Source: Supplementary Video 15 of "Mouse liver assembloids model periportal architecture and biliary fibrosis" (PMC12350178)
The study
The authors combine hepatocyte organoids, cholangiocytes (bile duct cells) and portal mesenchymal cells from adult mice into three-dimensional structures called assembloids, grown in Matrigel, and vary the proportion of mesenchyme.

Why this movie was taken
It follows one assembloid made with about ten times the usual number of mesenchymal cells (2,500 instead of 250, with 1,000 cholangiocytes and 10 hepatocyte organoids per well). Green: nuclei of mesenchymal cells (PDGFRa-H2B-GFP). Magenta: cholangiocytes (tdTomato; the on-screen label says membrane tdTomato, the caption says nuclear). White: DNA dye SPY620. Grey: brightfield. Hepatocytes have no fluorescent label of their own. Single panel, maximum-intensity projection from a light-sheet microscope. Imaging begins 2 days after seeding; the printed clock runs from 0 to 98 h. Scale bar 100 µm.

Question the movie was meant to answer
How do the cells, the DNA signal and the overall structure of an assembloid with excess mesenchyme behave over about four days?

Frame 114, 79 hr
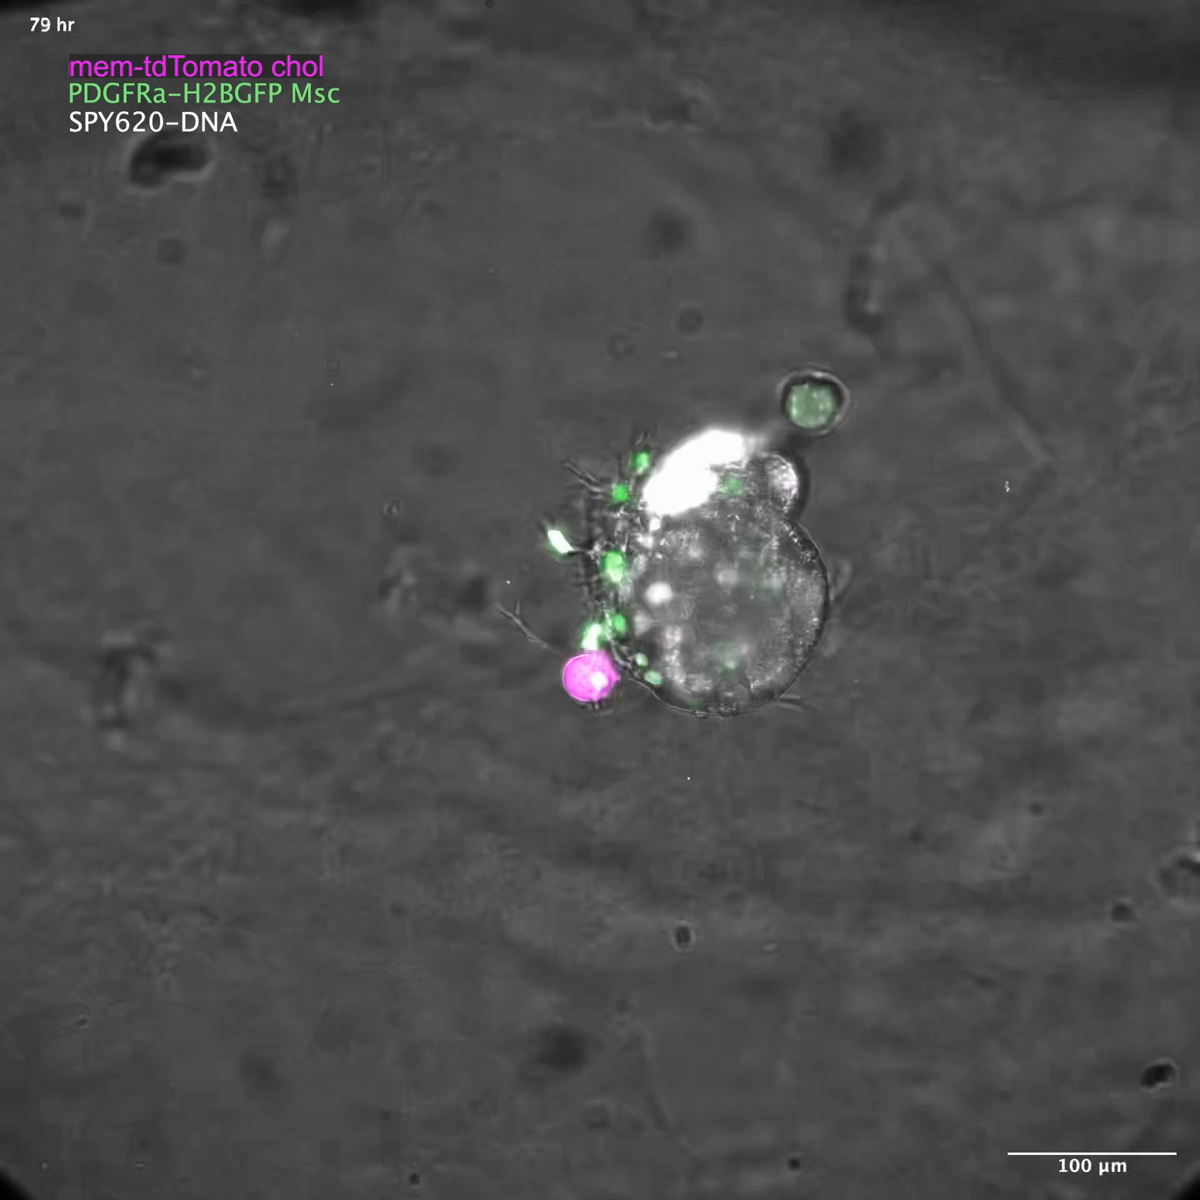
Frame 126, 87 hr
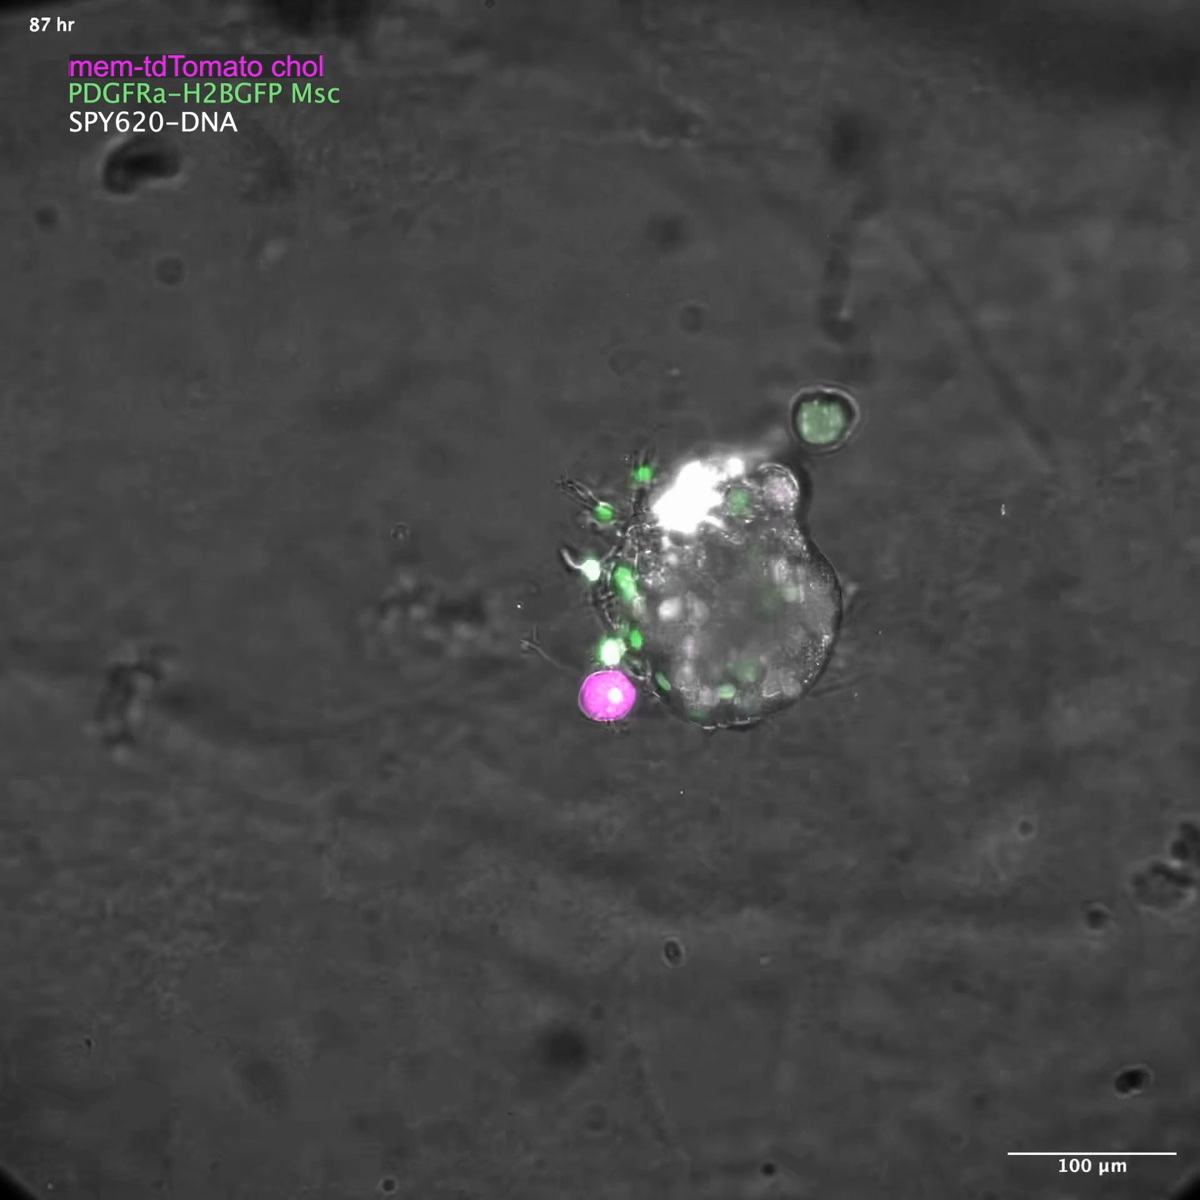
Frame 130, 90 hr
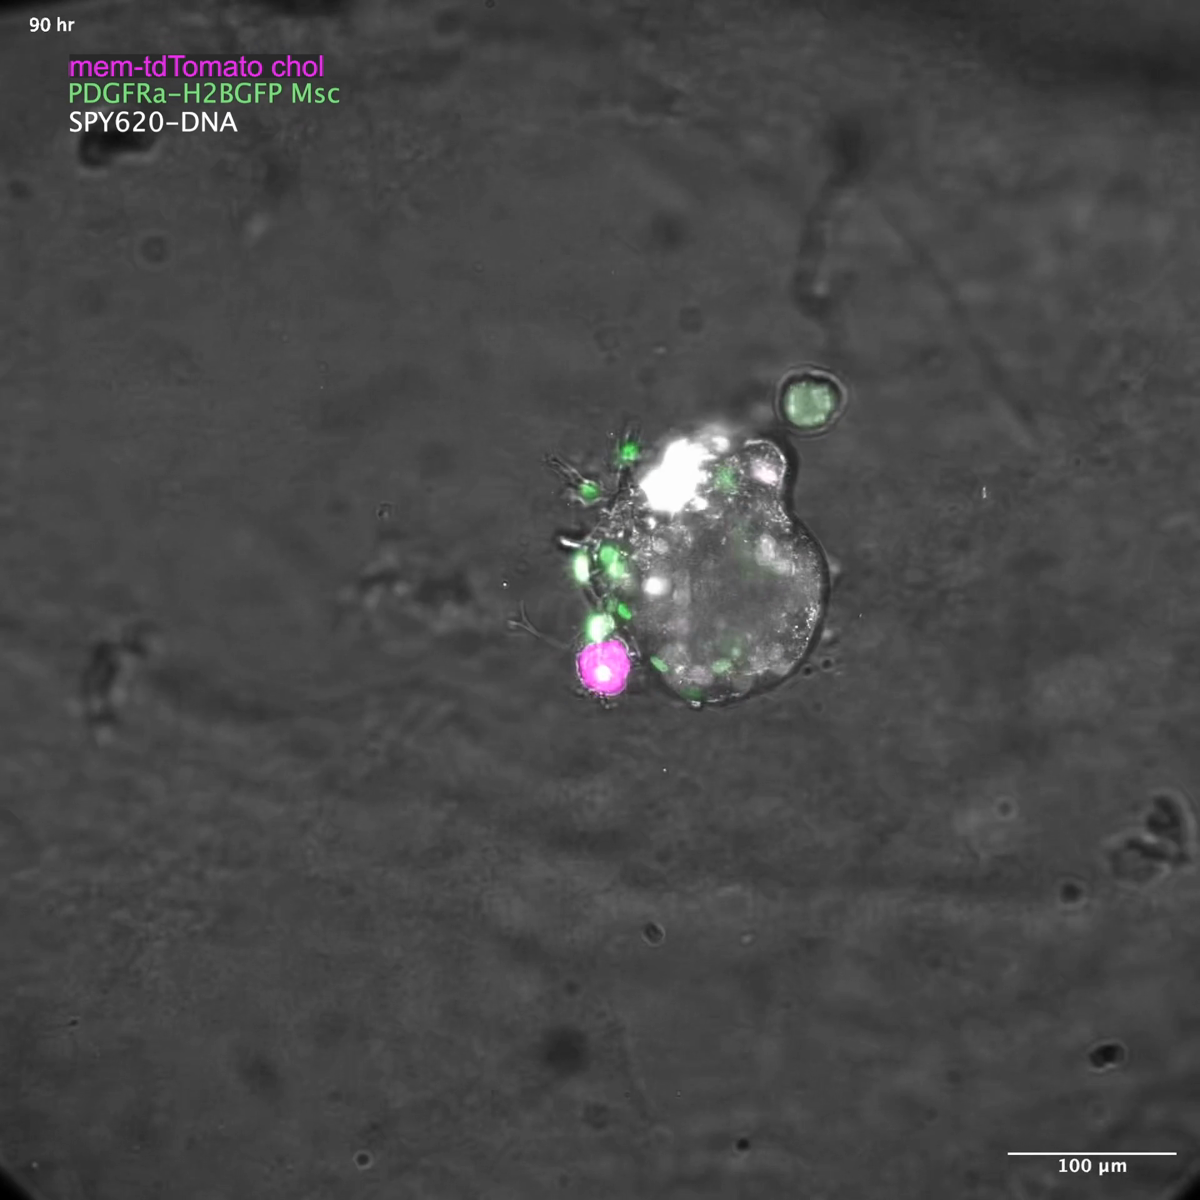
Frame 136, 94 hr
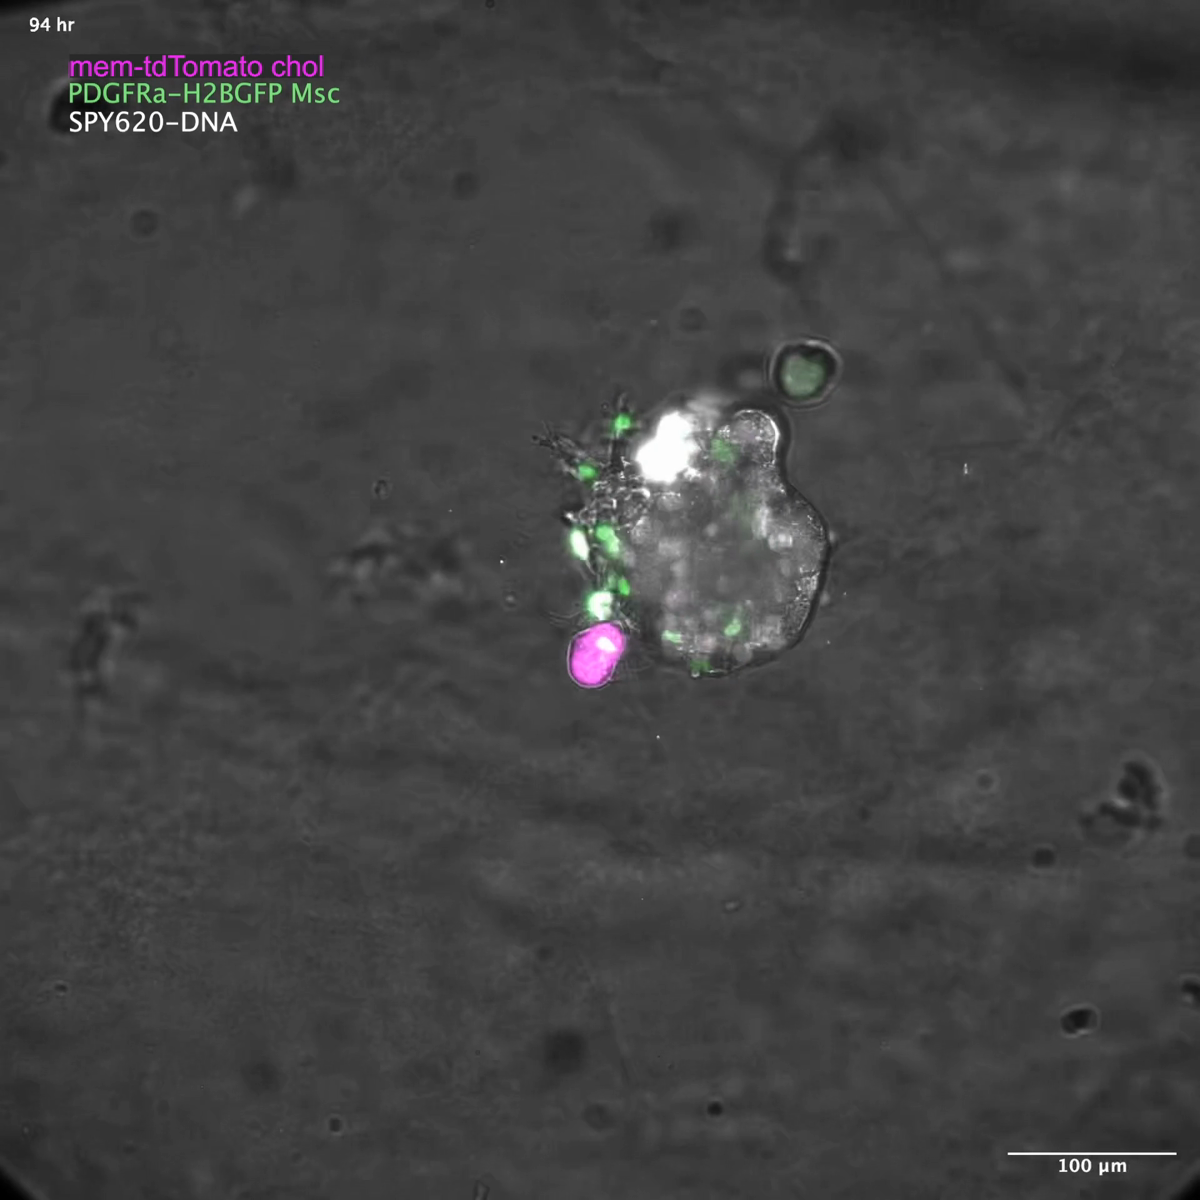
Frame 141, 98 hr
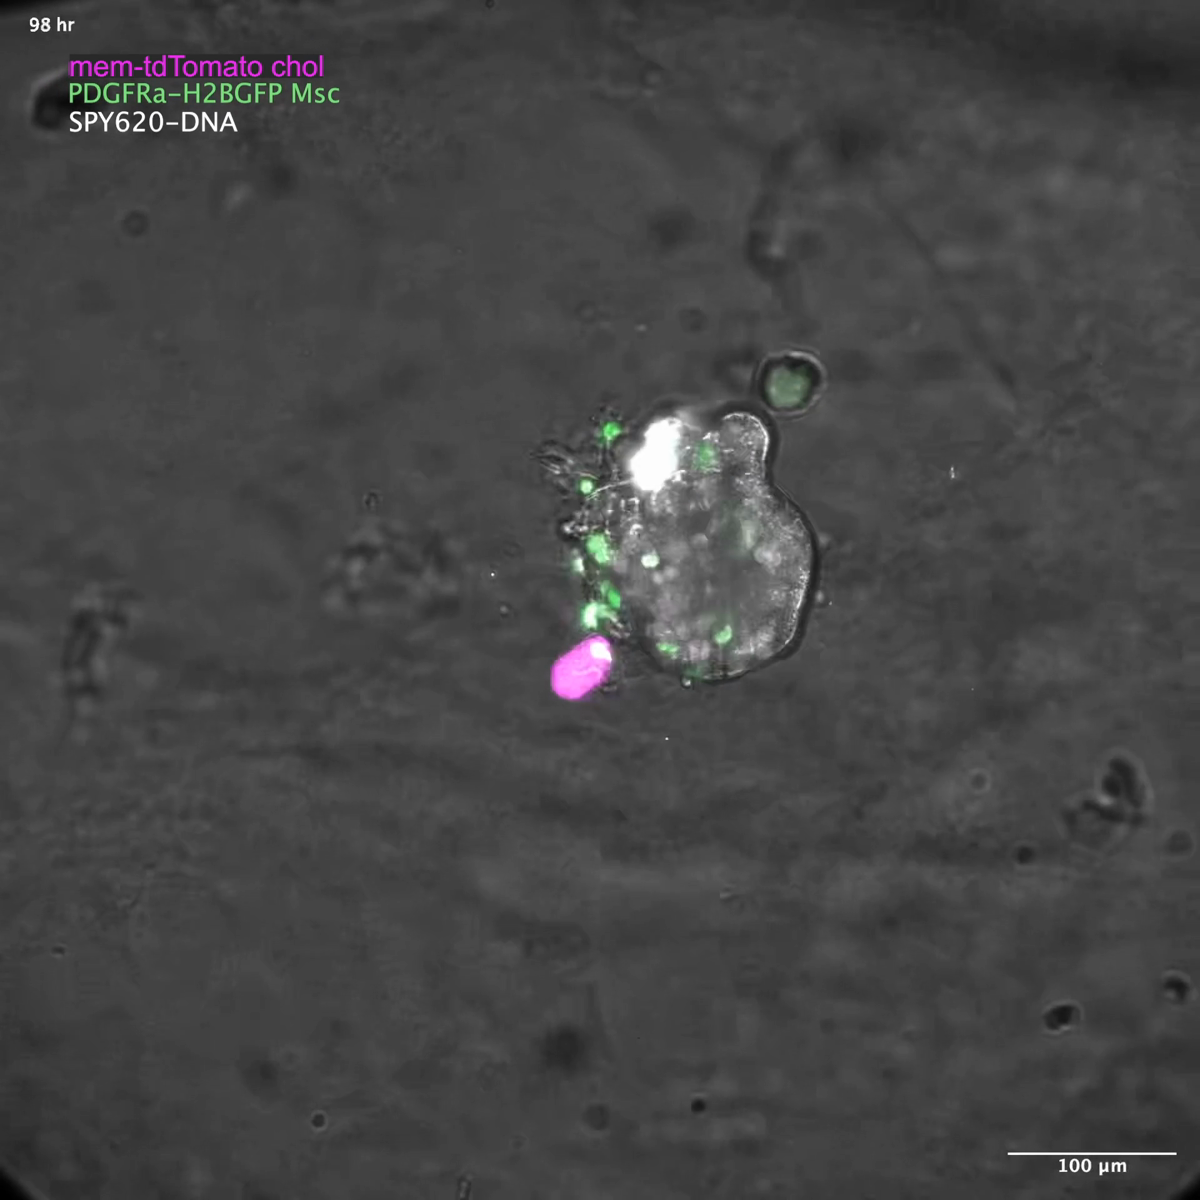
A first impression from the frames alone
After about 90 h of staying round, the cholangiocyte body roughens briefly and then elongates along the axis of its mesenchymal contact. Seen in frames: the outline is irregular at 89-90 h, then smooth, and the body becomes a capsule up to about 45 µm long. Its DNA-bright spot ends at the mesenchyme-facing end and the free end extends outward. Width changes little, so projected area probably rises. Inference: late symmetry breaking, the first step of a polarised cyst or tubule, or stretching by its mesenchymal anchor. It comes late, after mesenchymal retraction, which would fit release from contact restraint reported in earlier co-cultures, but the movie ends too soon.

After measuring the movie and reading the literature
Bile-duct cell cluster lengthens late beside mesenchyme
In the last eight hours of one movie a small cluster of bile-duct cells changes from nearly round to a capsule, but the one mesenchyme-free cluster that could be measured in a companion movie lengthens and rounds up again five times, and the 'DNA spot' that seemed to mark a pole is probably a connective-tissue nucleus seen in projection.

What cannot be tested comes first. There are no z-stacks, separate channels or later frames, so true 3D lengthening, cause and persistence are open. The event is one elongation of one body in one movie.

The lengthening is real in projection. Aspect ratio averaged 1.13 (maximum 1.23) over frames 91-127, was 1.03 at frame 130 and 1.48 at frame 141; the long axis went from 33 to 44 µm, with width near 30 µm. Three thresholds agree. About a third of frames are repeats, leaving eight distinct images. An isolated round object kept a ratio of 1.10-1.21, though it reached 1.28 in the last frame as its signal faded. Area was already rising from frame 86. The brief roughening is seen by eye in two images.

The polarity evidence fails. The white spot has a green fringe until frame 80 and loses it when magenta surrounds it. It stays about 25 µm from the bright mesenchymal anchor from frame 61 to 136, while the cholangiocyte body moves past it. It is most likely a mesenchymal nucleus seen in projection; separate channels would settle this, because green on magenta and DNA dye both print white. The long axis is 25-30 degrees off the contact line. The near end moves with the anchor and the far tip advances about 12 µm, which argues against stretching by the anchor.

The main comparison is one free cholangiocyte body in Video 7, never closer than 42 µm to a green nucleus (3 µm in the main movie). It makes six excursions to a ratio of 1.30-1.70; five return to 1.10 or less, and in those five its area is greater when elongated. The sixth has falling area, and some changes occur between neighbouring images, so rotation or focus contributes. One body in a normal-ratio culture shows that mesenchymal contact is not required for elongation of this size; it does not show the cause in the main movie.

I favour ordinary shape fluctuation of a growing early cyst, about 60%, with turning of an elongated body at about 20%. Directed outgrowth is about 10%. Release from contact arrest is unsupported: contact persists and growth started earlier.

The authors picture the event without remarking on it: Peer Review Fig. R19d shows what appears to be this assembloid with the magenta body round at 126 h and elongated at 147 h, and discusses only DNA bursts. Extended Data Fig. 7d prints the Video 7 body. The nearest opened papers are PMC8577825, on contact-dependent growth of ductal organoids, and PMC7903752, on size oscillation and rotation of epithelial organoids. Only the unremarked shape change in one contacted body is new.

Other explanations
(a) Turning of an already elongated body into the plane, about 0.2. For: 2D projection; steady width near 30 µm; rapid AR changes in Video 7; brightfield rim lost at frames 139-141, so focus or height changed. Against, weakly: a 44 x 30 x 30 µm body seen end-on would project about 707 µm2, but frame 130 measures 826 µm2 and 33.1 x 32.1 µm; lengthening is progressive in 131-141. The spot is no evidence either way because it is not fixed to the body. (b) Directed outgrowth away from mesenchyme, about 0.1. For: near end stays with anchor, far tip advances 12 µm. Against: 25-30 degrees off axis; spot is not a pole marker; Video 7 elongates without mesenchyme; n = 1. (c) Stretching by the anchor, about 0.05. For: contact persists. Against: no near-end movement away from the far end; no puller visible at the free tip. (d) Display, threshold or repeated-frame artefact, about 0.05. For: about 40% of body pixels saturated, green control reached AR 1.28 in the last frame. Against: three thresholds agree and the shape change is plain by eye over 8 images. Release from contact arrest: untested; contact continues and area rises before elongation.

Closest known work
Nearest opened: PMC8577825, mouse ductal organoids with SCA1+ portal mesenchyme: non-contacted organoids grow, contacted ones grow little or collapse, via Notch. Same cell types and time-lapse of contact; elongation not reported in passages read; here the contacted body grows modestly while still contacted. PMC7903752 (opened): light-sheet imaging of pancreas and cholangiocarcinoma organoids with size oscillation, collapse, re-expansion and rotation, without mesenchyme; closest to the explanation chosen. PMC12238380, PMC12807866 (abstracts only): lumen pressure and proliferation set lumen shape. PMC10805323 (abstract only): fibroblast contact and contractility induce mammary branching; precedent for the directed reading, untested here. PMC12350178: source (opened). Left as new: only the unremarked shape change in this one contacted body.

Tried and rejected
First segmentation failed where white overlaps magenta; replaced by a check (a check was the same attempt, no output). White spot as marker of rotation or polarity: rejected, it stays with the mesenchymal anchor (the pooled SDs printed there are spoiled by misassigned anchors and are not used). Background registration shows large apparent drift, so motion is given relative to the anchor. Fluorescence sum as mass: rejected, about 40% of pixels saturated. Video 6 body after contact with the hepatocyte organoid: segmentation unreliable. Volume from the projected axes (17.9 -> 20.4 thousand µm3, frames 130-141) assumes a body of revolution, so not used as proof of growth.

